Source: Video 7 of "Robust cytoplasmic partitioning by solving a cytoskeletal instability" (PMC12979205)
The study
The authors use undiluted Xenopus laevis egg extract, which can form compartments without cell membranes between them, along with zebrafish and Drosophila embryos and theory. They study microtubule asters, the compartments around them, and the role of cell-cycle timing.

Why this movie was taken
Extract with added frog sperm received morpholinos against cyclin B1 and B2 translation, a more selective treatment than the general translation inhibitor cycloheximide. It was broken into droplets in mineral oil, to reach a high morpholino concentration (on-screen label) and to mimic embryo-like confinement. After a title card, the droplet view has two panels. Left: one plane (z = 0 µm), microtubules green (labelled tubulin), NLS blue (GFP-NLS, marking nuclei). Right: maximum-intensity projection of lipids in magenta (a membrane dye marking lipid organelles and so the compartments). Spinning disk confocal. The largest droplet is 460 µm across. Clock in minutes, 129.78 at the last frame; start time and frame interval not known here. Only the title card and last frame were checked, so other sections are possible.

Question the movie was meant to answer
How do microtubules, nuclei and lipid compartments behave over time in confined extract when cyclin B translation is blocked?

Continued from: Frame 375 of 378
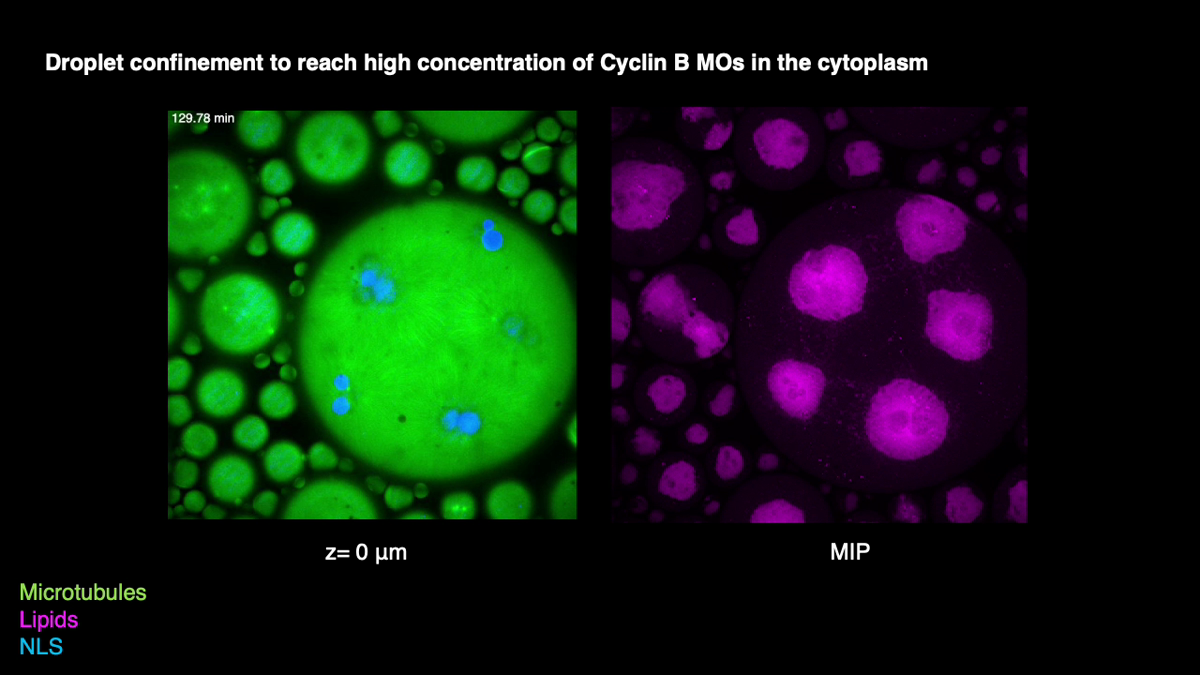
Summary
Interphase asters grow by microtubule nucleation and polymerization, while dynein probably carries lipid organelles toward their centres, dividing shared cytoplasm without membranes. At 0 min, the largest droplet already held about seven lipid bodies with roughly a dozen lobes. Lobes within bodies merged first, by about 9-14 min; neighbouring bodies then touched by about 19 min and fused to roughly five domains by 28 min, as expected if one aster invades another, although attraction between centres could look similar. A nucleus-sized lipid-free body crossed the bridge between the two lower masses at 15-22 min. Around 44 min, a small droplet apparently joined the largest one, and the upper aster's compartment absorbed its lipids by about 68-72 min. The five domains then stayed separate to 129.78 min.

GFP-NLS became compact by 9-19 min and brightened over two hours. NLS bodies were eventually seen in all five domains; the right one's was visible at 17-20 min, left the imaged plane and returned after about 100 min. In the upper-left droplet, one nucleus apparently ruptured at about 51 min while its neighbour survived and grew. Microtubule arrays persisted with no visible mitotic disassembly.

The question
The movie answers partly. With cyclin B translation blocked, the largest droplet's asters persist, its nuclei keep concentrating GFP-NLS, and no compartment there divides. Lipid compartments coarsen by fusion early (frames 62-141), absorb one newcomer (172-235), then hold at five (238-375). Cycling extract filmed in the same study enters mitosis about every 37-44 min, so 130 min without one supports sustained interphase arrest. Partitions can therefore merge without a mitotic reset, but merging need not run to completion in this time. The causes are less clear: no untreated droplets are shown, cyclin B and Cdk1 are not measured, and invasion of individual microtubules is not resolved. Nuclei are seen in a single plane, so their appearance or loss is often ambiguous.

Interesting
First, fusion stops at five well-spaced domains for about an hour. In the study's cycloheximide-arrested extract, which is not confined in droplets, compartments instead keep merging past 80 min and gather nuclei into large clusters. Fewer, well-spaced or evenly matched asters, or the droplet itself, may stabilize the partition here. The plateau is clear, its cause unknown. Varying sperm density and droplet size, or inhibiting PRC1, Kif4A or dynein, would test this.

Second, all five domains arose from two or more lipid lobes and later hold paired nucleus-like bodies. Compartment fusion probably pools nuclei without merging them; in the bottom domain the two bodies can be followed coming together. Some pairs may predate fusion, as two NLS bodies already shared one mass in the upper-left droplet at 9 min. Differently labelled sperm DNA and three-dimensional imaging would decide.

Third, bright microtubule foci appear after about 105-120 min beside nuclei in the largest droplet, in the upper-left droplet and at the edge of the medium one, whose lipid bar narrows into two lobes. Centrosomes may duplicate or nucleate more strongly without mitosis and then pull organelles apart. Confidence is low, since depth shifts could reveal foci. A centriole marker, with and without Plk4 or Cdk2 inhibition, would test it.

